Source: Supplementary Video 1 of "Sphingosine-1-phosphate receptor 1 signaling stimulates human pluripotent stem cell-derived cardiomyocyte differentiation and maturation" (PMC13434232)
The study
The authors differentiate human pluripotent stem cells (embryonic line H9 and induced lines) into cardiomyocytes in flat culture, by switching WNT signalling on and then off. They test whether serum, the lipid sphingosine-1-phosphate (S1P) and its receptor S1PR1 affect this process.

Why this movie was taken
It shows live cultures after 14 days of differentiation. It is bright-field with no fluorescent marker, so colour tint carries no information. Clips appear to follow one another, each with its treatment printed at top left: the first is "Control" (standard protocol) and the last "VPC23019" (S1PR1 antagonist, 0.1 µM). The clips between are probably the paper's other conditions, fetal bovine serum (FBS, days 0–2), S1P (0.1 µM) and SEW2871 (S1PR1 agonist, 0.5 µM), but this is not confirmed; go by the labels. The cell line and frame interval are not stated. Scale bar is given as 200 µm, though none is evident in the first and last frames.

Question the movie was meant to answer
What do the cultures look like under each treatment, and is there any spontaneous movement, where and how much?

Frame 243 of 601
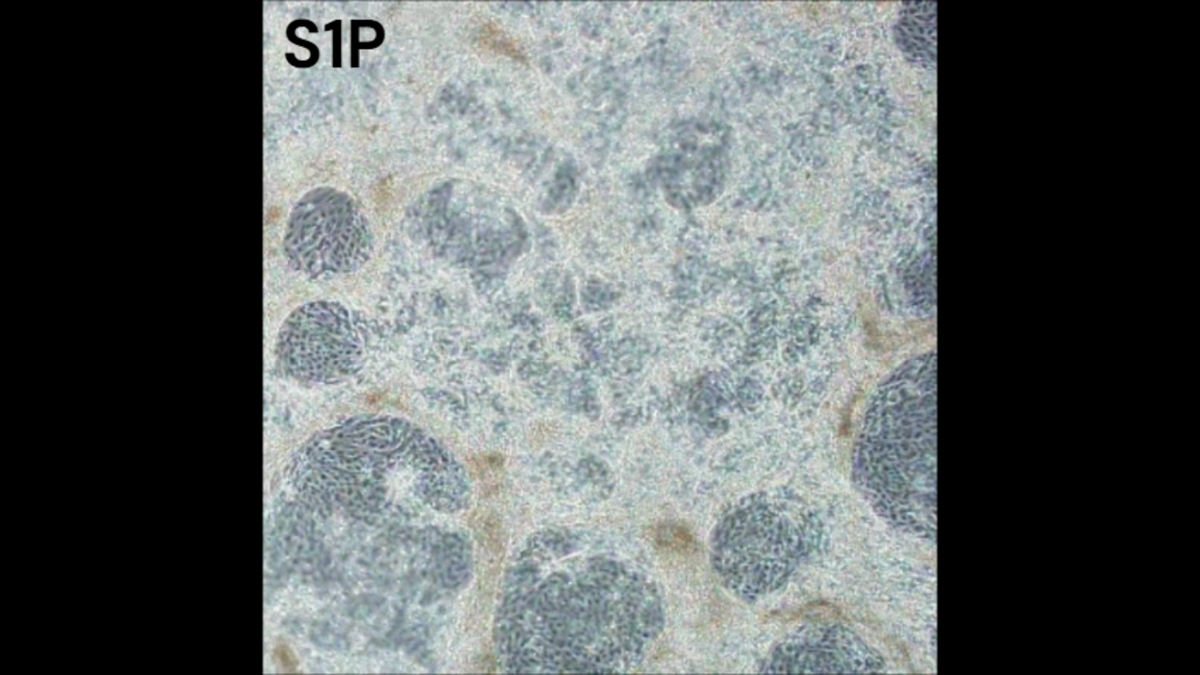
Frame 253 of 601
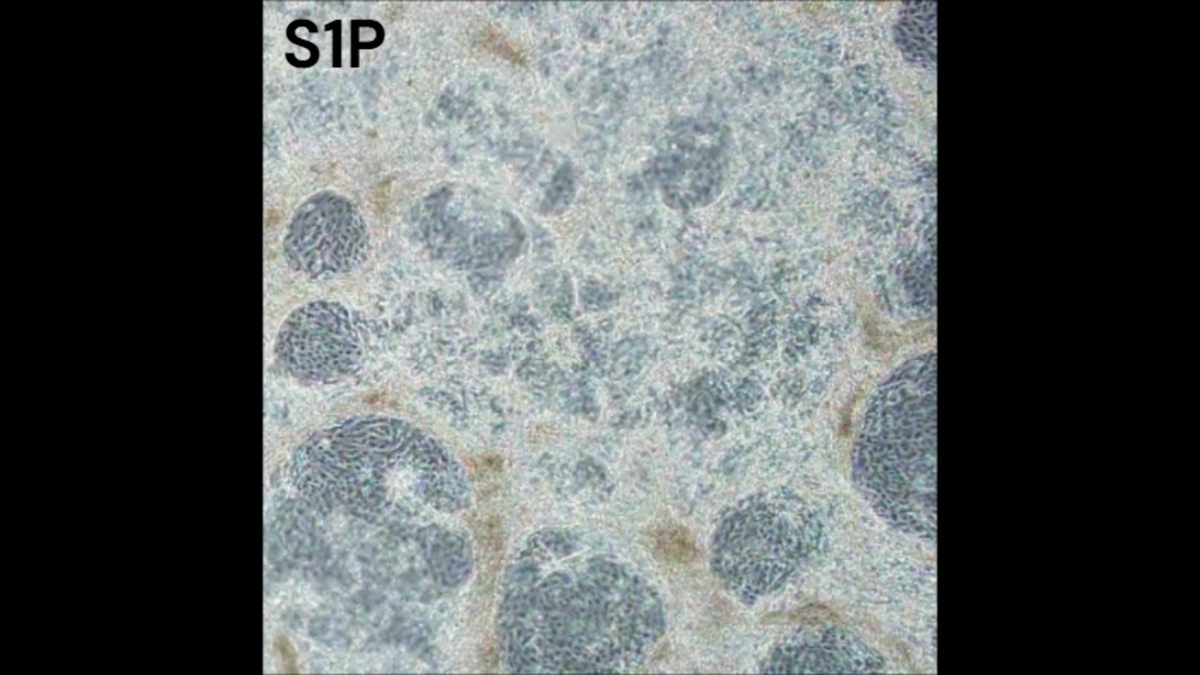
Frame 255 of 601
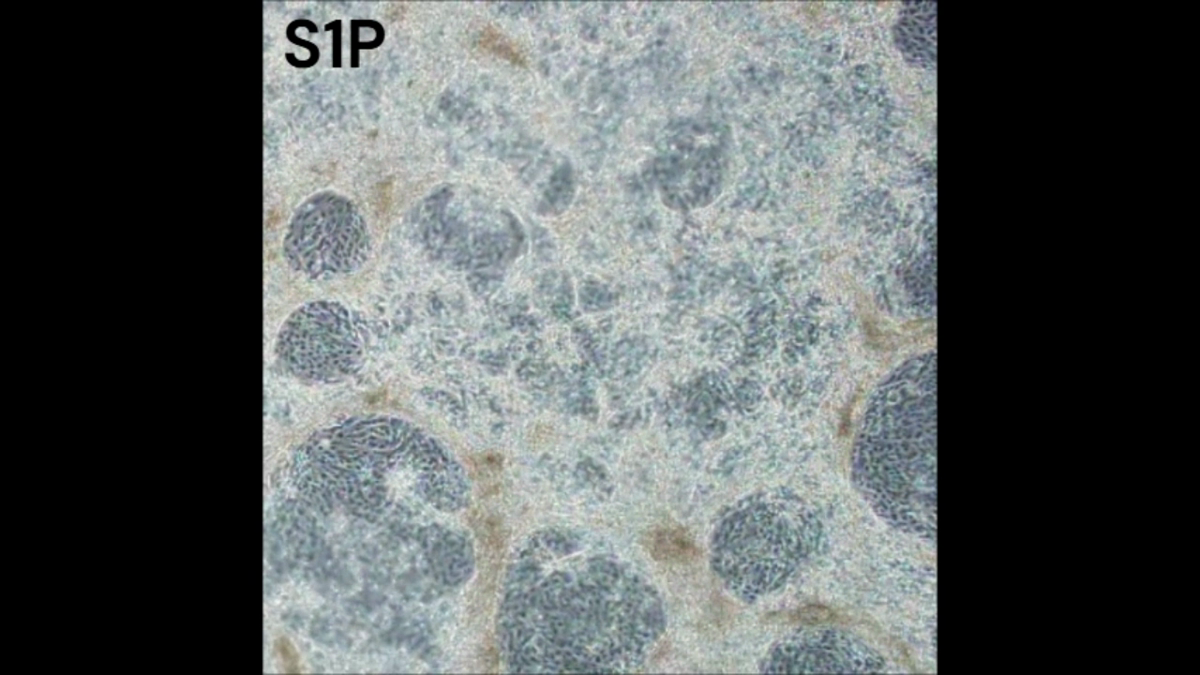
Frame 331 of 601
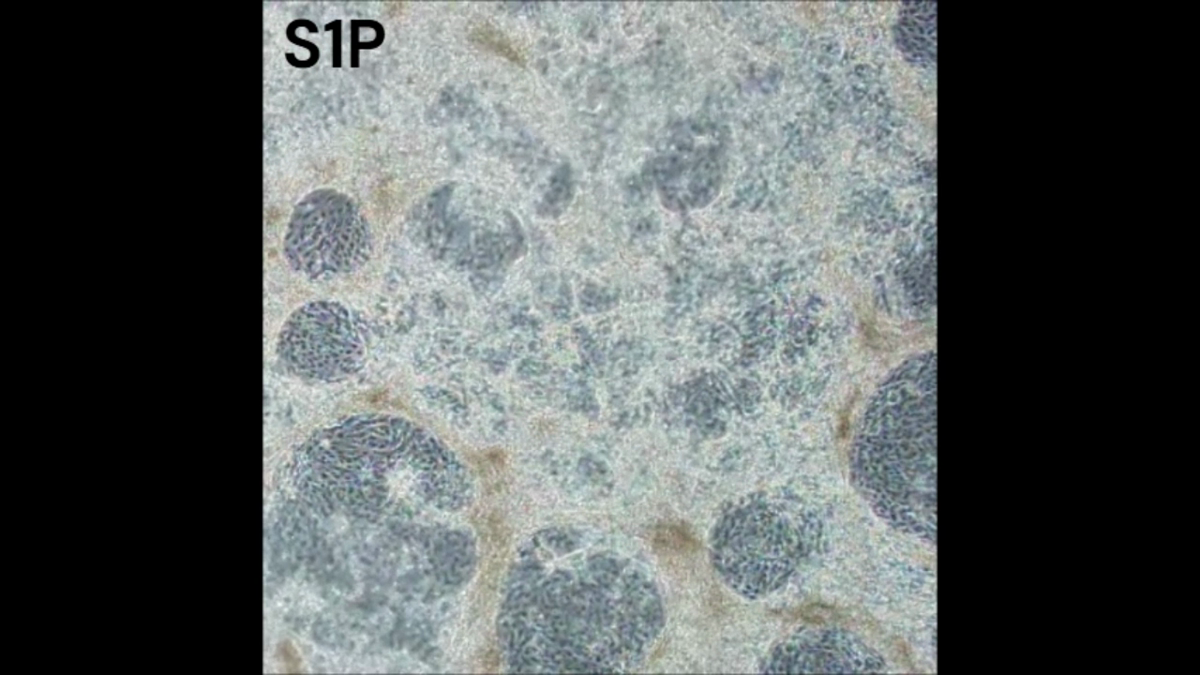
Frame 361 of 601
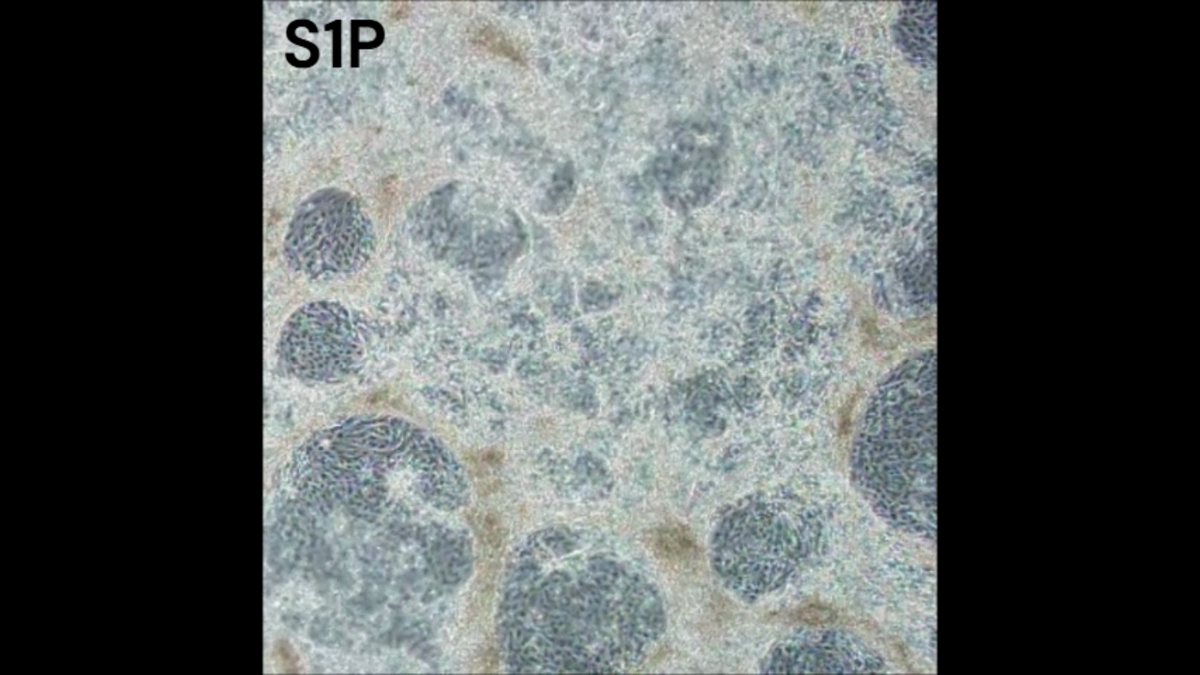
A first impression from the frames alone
Contraction seems to circulate round a small patch under S1P, which may be anchored re-entry and not pacemaker-driven beating. Frame-by-frame notes record tissue shortening in turn on the border side, below, beyond and above the dark patch, then on the border side again, about every 35 frames for three turns with no clear whole-field rest. The dark patch is carried in a small loop. In the stills, bright strands meet at this patch, so it could be a structural obstacle that pins a rotating wave. FBS and SEW2871 sheets instead show one-way waves. If this is re-entry, the beat interval reports conduction time round a path and not automaticity, so it could not be read as a chronotropic or maturation effect of S1P. Successive waves entering from the border and bending round the patch remain a real alternative.

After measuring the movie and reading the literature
Beating wave circles repeatedly in S1P-treated heart-cell sheet
In the one S1P-treated heart-cell sheet filmed in this movie, a band of shortening circles the same area for about three turns; this looks like a self-sustaining circulating (re-entrant) beat, but a wave also enters from below and an outside pacemaker is not excluded.

What could not be tested comes first: there is no voltage or calcium map, no wider field and no stimulus, so re-entry is inferred from motion alone, in one clip.

A sheet driven by a pacemaker should show a wave that crosses, leaves, and is followed by rest. The S1P clip (1 of 1 filmed in Video 1) differs. After local motion is converted to shortening, a band passes from the left of the upper sheet to below, to the right, to the top and back to the left, about every 36 frames, for about three turns. The phase map winds once around a point near a small dark patch: in 18 of 18 ring fits at radius 45-70, in 5 of 5 frame subsets, in 296 and 300 of 300 bootstrap resamples and with a second tracker. FBS and SEW2871 do not rotate. The first reader's observation is confirmed. It is weaker close to the core: 30-px rings give the winding in only 3 of 6 fits, and the first one-turn window gives 11 of 12 overall.

Is it re-entry? I put it at 60%. The left side shortens after the top-left in 2 of 2 turns with a top-left peak, ahead of the far left in 2 of 3, and ahead of the lower left in 3 of 3, as expected if the previous turn re-excites it. But a wave also enters from below. It leads the bottom of the ring in 3 of 3 turns, and the lower-left strip leads or ties with the left site in 3 of 3. Turn intervals are uneven, and an out-of-sequence peak appears near the end. An outside driver or a larger circuit therefore remains possible. Rigid plastic can also distort contraction, and the inferred speed of about 0.5 mm/s, on an assumed frame rate and an uncertain scale, is far below published day-18 conduction.

Anchoring is weaker still: the core moves from above-left of the patch to just below it.

A possible second case, in knockout cells given S1P and anisomycin, has a gap in one sector and other singularities. I do not count it as a repeat, and no treatment effect can be claimed.

The paper does not mention rotation. Its S1P electrode map shows one-way spread over 11 ms, in cells moved to an electrode chamber. Spontaneous re-entry in human stem-cell-derived rings and rat sheets is known. This is a probable new case of a known kind. Its practical point is a caution: beat rate in such a field may report circuit time.

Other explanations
1. Waves from an outside driver, entering from below or the border and bending round a partly blocked region: about 0.3. For: the below site leads the ring's bottom in 3 of 3 turns, phase is earlier towards the bottom edge, and turn 1 starts at the left/lower left. Against: top-left leads left in 2 of 2 turns, the phase runs tangentially in the top-left sectors, and lower-left follows left in 3 of 3 turns. A larger circuit outside the field, feeding both, is also possible and is not separated from this.

2. Mechanical illusion: passive islands tugged by neighbours, or multiphasic contraction on rigid plastic: about 0.07. For: PMC9299844 shows complex contraction with identical action potentials on rigid substrates. Against: that pattern is patchy; S1P shows one ordered travelling band, and FBS round a dark patch gives no rotation.

3. Compression, repeated-frame or label artefact: about 0.03. For: duplicated frames, lost texture, false singularity at the label. Against: FBS in the same file gives no singularity, and odd and even frames agree.

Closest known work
Nearest: PMC7070090 (opened, passages): spontaneous re-entrant waves in hiPSC-cardiomyocyte rings, about 2-4 Hz and ~2 cm/s, without long rests. Same: spontaneous circulation that sets beat rate. Differs: engineered ring, calcium imaging.

PMC4452796 (opened, passages): re-entry in spontaneously active neonatal rat monolayers, ring kymograph, core ~0.31 mm². Same: rotation in a flat sheet. Differs: rat cells; re-entry in videomicroscopy was assumed from high frequency.

PMC7210299 (opened, passages): wave-front instability and possible re-entry in differentiating iPSC-cardiomyocyte layers under pacing.

PMC9299844 (opened, passages): multiphasic contraction on rigid plastic; basis of rival 2.

PMC5339708 (opened, passages): about 35 mm/s at day 18, much faster than inferred here.

PMC5509676 (abstract opening only): induced rotors in hESC atrial sheets. PMC8496155 (abstract opening only): abnormal conduction in mouse S1pr1 deletion.

Left as new: only that one undissociated day-14 S1P-differentiated human sheet shows a full turning contraction phase in plain bright-field. No S1P re-entry paper was found in one search.

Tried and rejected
- 8-px smoothed phase map: many spurious paired singularities.
- 30-px rings: unstable, -1 in 3 of 6.
- SEW2871 singularity near (215,255): 22 smoothly wound rings in the scan, but a region of near-zero fit, a non-rotating kymograph, and absent with the second tracker.
- Second S1P point at (66,30): at the printed label.
- Winding in nearly motionless clips: noise, displacement below about 0.11 px.
- Video 2 S1P and SEW2871 clips: flow unreliable.
- Early quiet in the S1P clip as proof of rest: other clips start the same way.
- Copied-loop explanation: frames 36 apart differ.
- A fixed travel-time estimate from the bottom strip to the left site (used in my first draft): dropped, because apparent speeds differ too much between sites.

